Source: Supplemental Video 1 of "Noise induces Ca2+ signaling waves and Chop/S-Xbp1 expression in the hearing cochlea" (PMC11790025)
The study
The authors image calcium live in hair cells or supporting cells of neonatal and mature mouse cochleae, and measure stress-response (unfolded protein response) genes after noise exposure.

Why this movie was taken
It is part of checking the calcium-sensor mouse in neonatal tissue before using it in adults. The sample is a cochlear explant from a neonatal (P3-P5) Sox2Cre-GCaMP6f mouse, cultured overnight. Supporting cells are meant to express the cytosolic calcium sensor GCaMP6f (green, brighter when calcium rises). No drug or noise treatment is stated for this clip. Single panel, resonance confocal, 60x water-immersion objective. Labels: IS, inner sulcus (top); HC, hair-cell region (middle); OS, outer sulcus (bottom). One image per second; the printed clock runs from 0 to 195 s, part of a 600-s recording. File frames are repeated, about 196 being distinct. Scale bar 20 µm.

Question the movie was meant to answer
What does calcium do over time in the supporting cells of the untreated neonatal cochlea, and does it differ between regions?

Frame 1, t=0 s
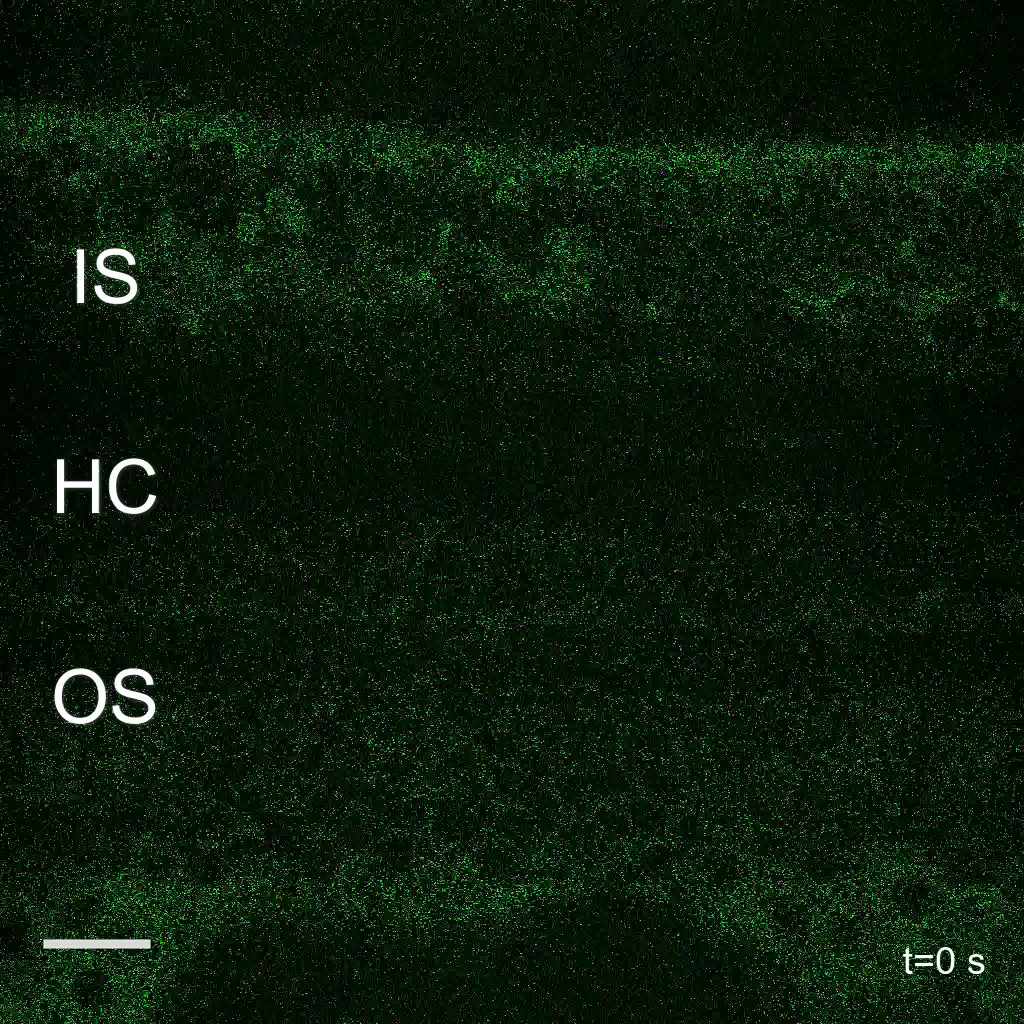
The neonatal cochlear epithelium is at low calcium in this first image, with no cell clearly in a strong calcium transient. GCaMP6f is faint along the medial edge of the inner sulcus, in a few patches among its cells, and near the lateral border of the outer sulcus. Those patches could be cells with slightly raised calcium or simply more sensor or better focus; one image cannot separate these. The band between, where the hair cells sit, is darkest, as expected if hair cells lack the sensor, although the pillar and Deiters' cells around them may also be quiet, weakly expressing or out of the focal plane.

At P3-P5, before hearing begins, the inner sulcus region holds the tall supporting cells of Kölliker's organ. In other work these cells spontaneously release ATP, which acts on P2Y receptors; IP3 then frees calcium from the endoplasmic reticulum. Gap junctions and further ATP release can spread the signal as a wave, and the ATP-driven activity excites nearby inner hair cells, helping auditory circuits mature.

With no stimulus stated, the recording asks whether such activity arises on its own here, whether it stays within single cells or spreads, and whether inner and outer sulcus differ.

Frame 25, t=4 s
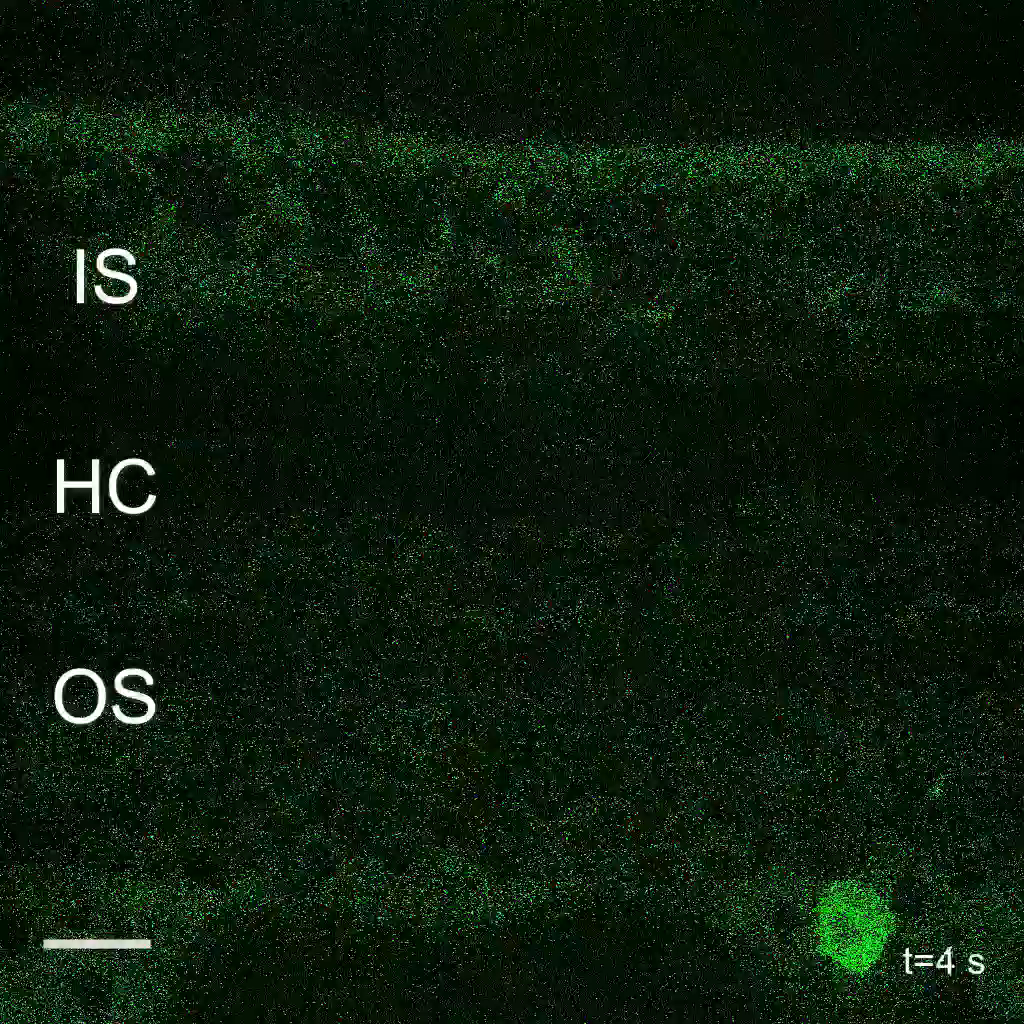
A single cell at the lateral border of the outer sulcus fires a strong calcium transient, the first clear activity in the recording. It was no brighter than its neighbours at 3 s, yet by 4 s GCaMP6f is bright across its whole body, about 15 µm wide. The slightly dimmer centre is probably the nucleus, from which this sensor is largely excluded.

Such a fast, cell-wide rise fits IP3-driven release from the endoplasmic reticulum, perhaps triggered by ATP at P2Y receptors. Calcium entry through P2X channels, or stress in a cell near the explant's edge, could look the same. The cells touching it remain dim, so no wave has spread, though the signal may be too recent to have crossed gap junctions.

Another outer sulcus cell, some 50 µm away, showed a faint rim at 3 s that was gone by 4 s, too weak and brief to count with confidence. The inner sulcus stays at its starting level, so its patches still cannot be called transients.

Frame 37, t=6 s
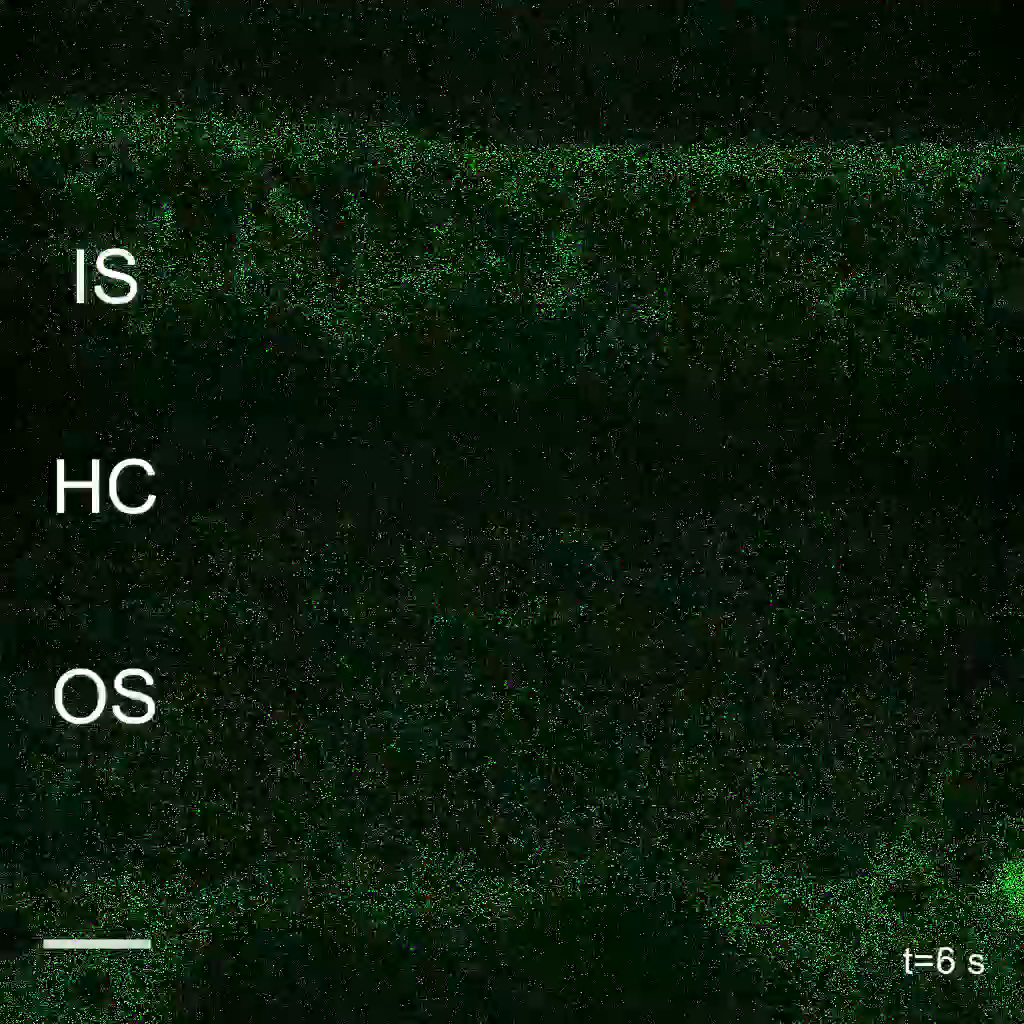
The single-cell transient becomes a short intercellular calcium wave along the lateral outer sulcus. At 5 s GCaMP6f brightens in roughly half a dozen cells on both sides of the first cell and toward the hair cells, a patch nearly 60 µm wide, while the first cell is already dimming. By 6 s these cells have fallen back close to rest, leaving a faint glow around dark nuclei, and one cell farther along the border, at the edge of view, is bright.

The rise and rapid clearance argue against a dying edge cell. IP3 passing through connexin 26/30 gap junctions and ATP released to neighbours' P2Y receptors probably both contribute; SERCA and plasma-membrane pumps would then remove the calcium. About 30 µm in one second is faster than damage-evoked waves in other cochlear work, which start at 10–15 µm/s and slow with distance [PMC10899329], so ATP may have reached several cells almost together. The hair-cell band and inner sulcus do not join.

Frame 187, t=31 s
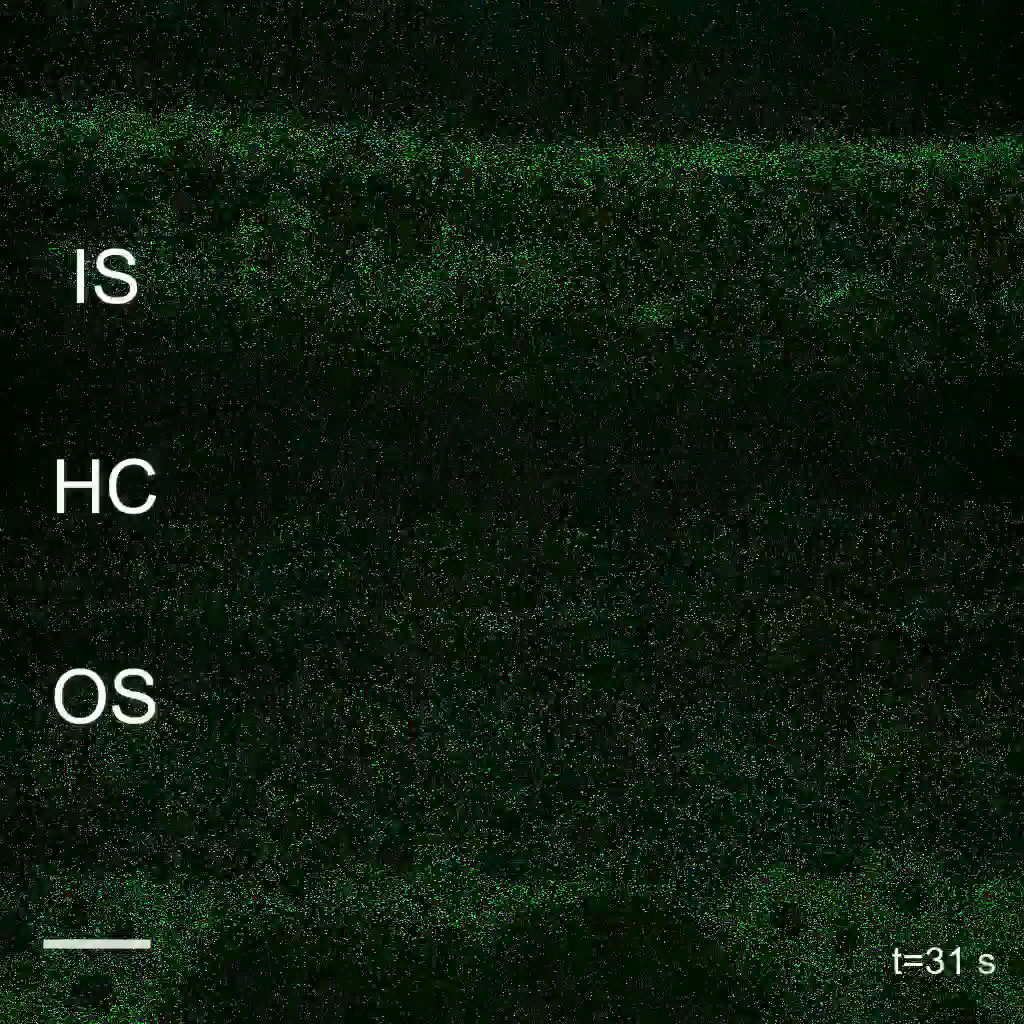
The lateral outer sulcus keeps firing small, brief transients, so the earlier wave was not an isolated event. At 10 s a border cell about 12 µm wide brightens toward the opposite end of the border, about 150 µm from the cell active at 6 s. By 11 s that cell has faded and a moderate signal fills a patch about 25 µm wide beside it, so activity passed to neighbours; all are dim at 12 s. The border between the two sites stayed quiet, so this is probably a new initiation. Farther along, one border cell fires at 15 s and again at 25 s, and its neighbour at 21 s, each for a single image and without recruiting a group. The repeat suggests that its calcium stores refill within about 10 s. Cells at the edge of view beyond the first wave brighten at 30 s and are dim by 31 s.

At 19 s the medial edge of the inner sulcus gives its first strong GCaMP6f signal, a flat patch about 14 by 7 µm that is gone by 22 s. It may be one supporting cell releasing stored calcium after local ATP signalling; a bleb passing through focus could look similar. It recruits no visible neighbours, and the hair-cell band stays dark.

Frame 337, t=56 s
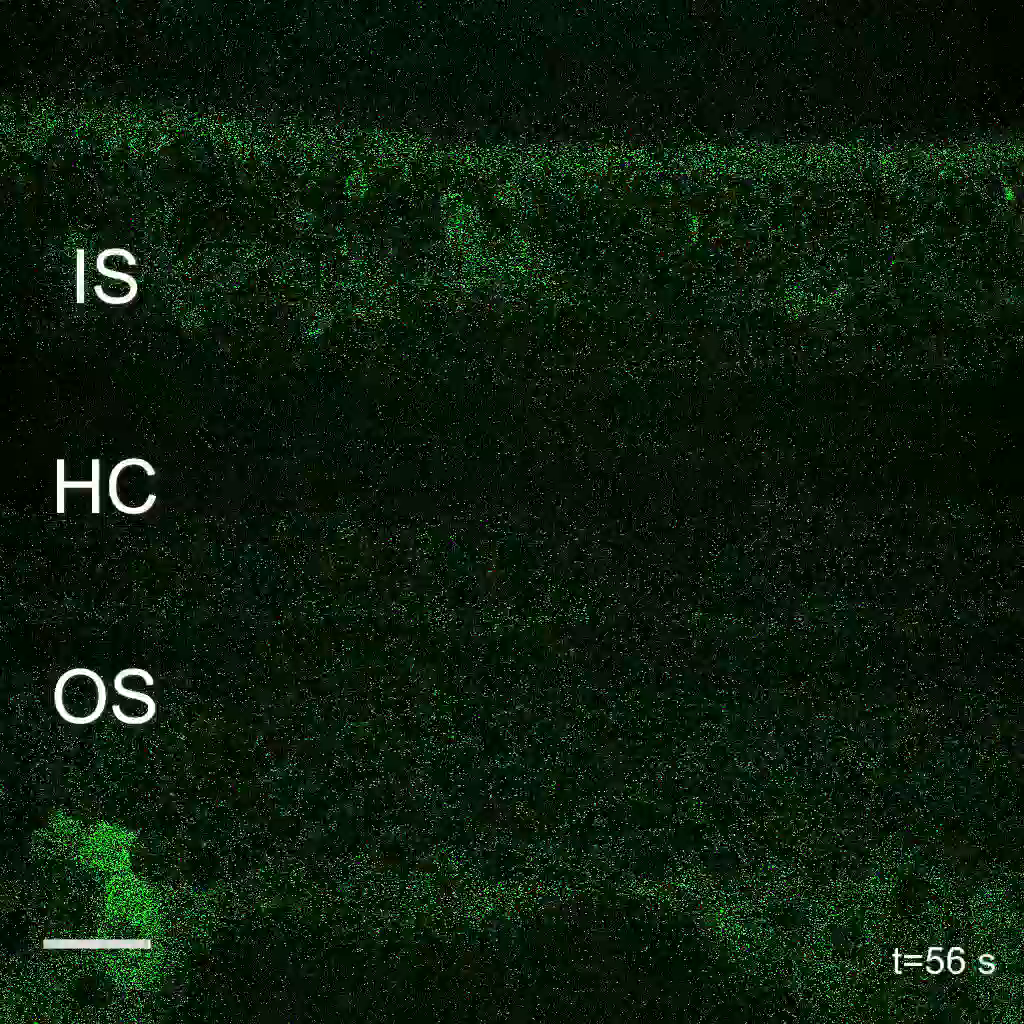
The lateral outer sulcus becomes repeatedly active along the whole visible border. An elongated border cell fires at 32 s, a group nearly 50 µm across at the opposite end at 33 s, and the cell at the edge of view beside it at 34 s. At 36 s the first-wave group lights up again, about 54 µm across with nearly the same outline as at 5 s, one image after a cell at its lateral side; a stable set of well-coupled cells probably responds together. At 40 s a group in the middle of the border is bright, and by 41 s the signal has moved about 25 µm along it, a visible wave. The lone cell seen at 15 and 25 s fires at 37, 44 and 53 s, so it can recover in about 7 s, like a small pacemaker. At 56 s a chain of touching cells about 30 µm long runs from the border toward the hair cells. Junctional IP3 and released ATP are likely carriers.

The inner sulcus behaves differently. A patch midway along it flickers from about 35 s and is clearer from 47 to 56 s, and a small spot near its medial edge persists from 34 s. This weak, longer-lasting signal may be low-level store release in Kölliker's organ cells, though focus drift could contribute. The hair-cell band stays dark.

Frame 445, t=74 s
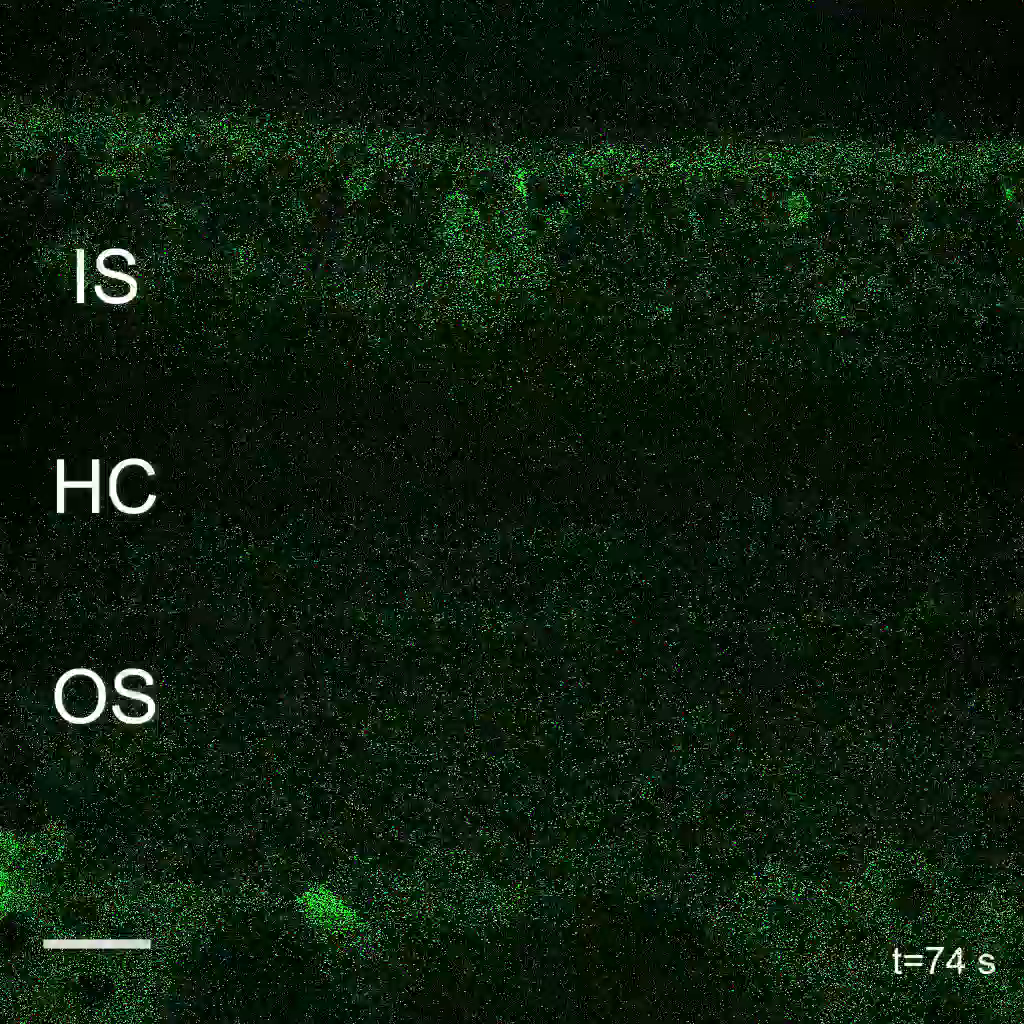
The lateral outer sulcus clears its chain transient within one image, as a cell at the edge of view beside it lights up at 57 s, and then rests for about five seconds. Activity returns at scattered single sites. A cell at the lateral side of the first-wave group is moderately bright at 63 s, the lone repeating cell fires at 64 s, 11 s after its last response, and a border cell about 17 µm wide beside the chain fires strongly at 72 s. By 74 s one elongated cell (about 15 µm) and a small group at the edge of view, some 60 µm apart, are bright. The border cells between them stay dim, favouring independent starts or diffusing ATP over a continuous gap-junction wave, though spread outside this plane could be missed. Most of the 56 s chain does not respond again; its cells may be refractory or simply were not reached.

Inner sulcus signals last longer: small ring-like profiles persist from about 53–57 s, and a spot near the medial edge from 64 s, all through 74 s. Sustained store release or calcium entry, or slower clearance, could explain this, as could a small bleb or a cell drifting into focus. None spreads, and the hair-cell band stays dark.

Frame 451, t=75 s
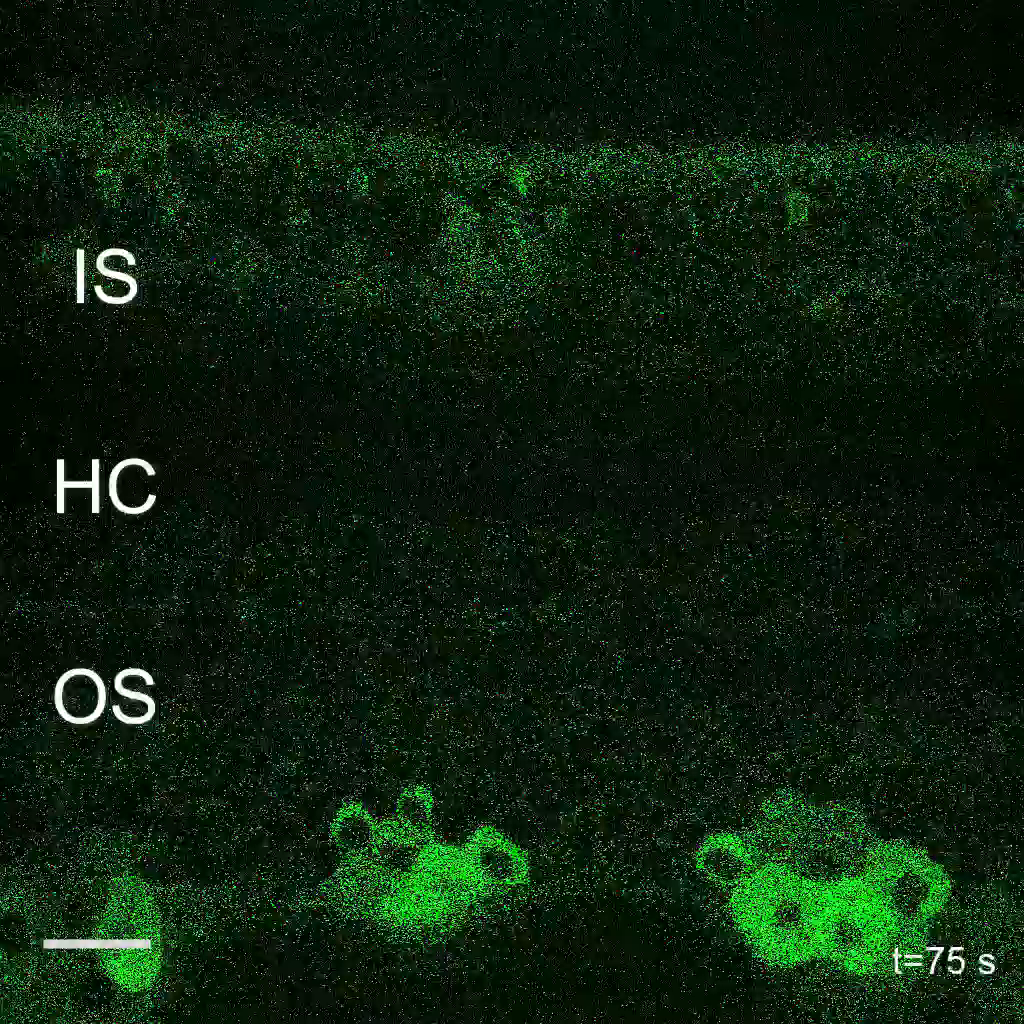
The lateral outer sulcus now produces its largest coordinated calcium response so far, with two groups of touching cells rising between consecutive images. One group, about 40 µm across, adjoins the elongated cell active at 74 s, which may have triggered it, and overlaps the cells that carried the 40–41 s wave. The other, about 50 µm across, had no clear precursor but has nearly the same outline as the groups at 5 and 36 s, so the same coupled cells respond together each time. Cells in the roughly 30 µm gap remain dim, arguing against one continuous wave in this plane. Separate local starts, each recruiting neighbours by gap-junctional IP3 and released ATP, fit better, though an ATP source outside the plane could have triggered both.

GCaMP6f fills the cytoplasm around dark nuclei. The dimmer medial cells may be joining late or responding weakly. Nearer the edge of view, another cell brightens as the 74 s group fades, so activity may have passed between them.

The inner sulcus keeps its small persistent spots without recruitment, and the hair-cell band stays dark, so synchronous multicellular activity has so far appeared only in the outer sulcus.

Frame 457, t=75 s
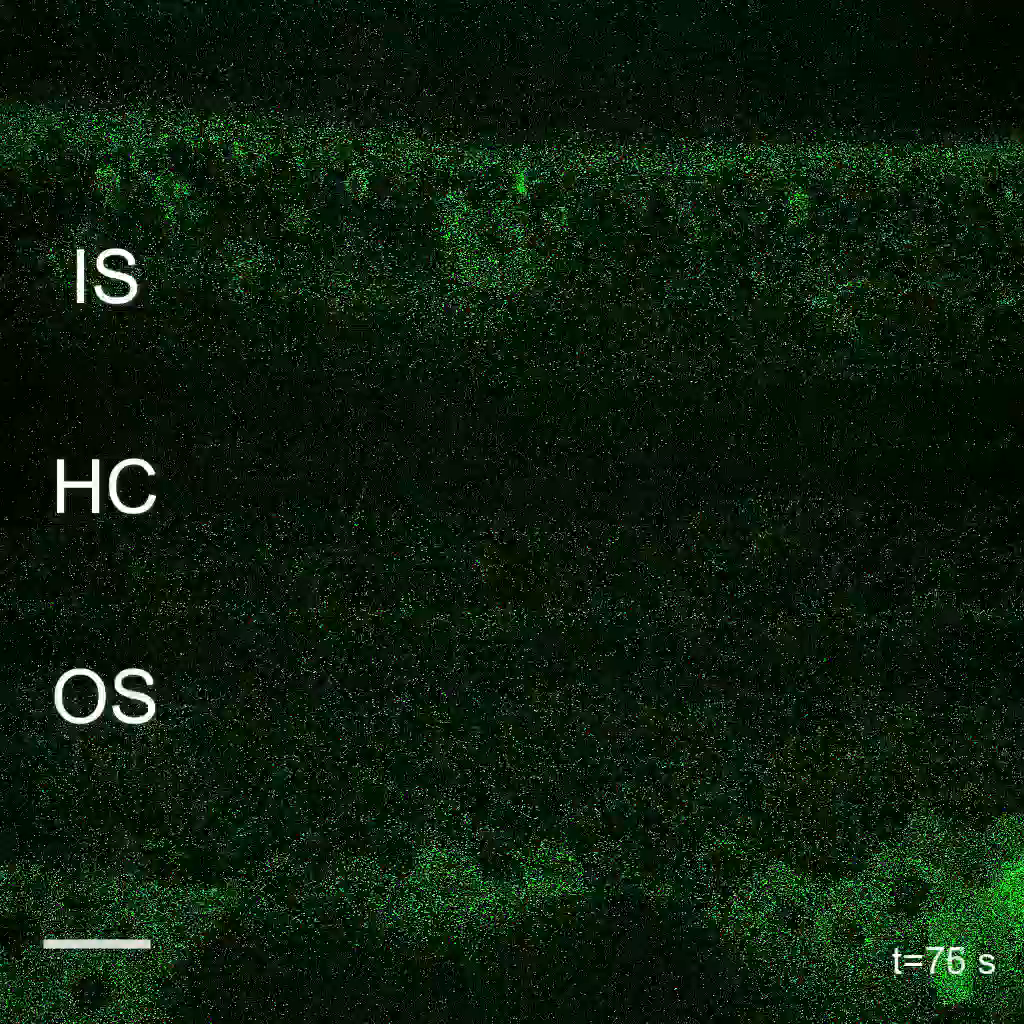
The outer sulcus clears its large coordinated response within one image, while activity moves to cells next to the larger group. GCaMP6f drops in both groups, and in the lone cell near the edge of view, to a faint cytoplasmic glow around dark nuclei. SERCA and plasma-membrane pumps probably do this once IP3-driven release stops. The larger groups at 5 and 36 s also faded within about a second, so rapid recovery is usual for these cells here.

Beyond the larger group, two bright patches now lie along the lateral border and at the edge of view, roughly 10 µm or less from cells that were active. This fits a short outward wave carried by junctional IP3, released ATP or both, although a source outside the view is possible. A faint cell beside the smaller group may have joined weakly or already be recovering, but nothing bridges the two groups.

The inner sulcus brightens only slightly in a patch about 15 µm wide, close to its usual flicker, and the hair-cell band stays dark.

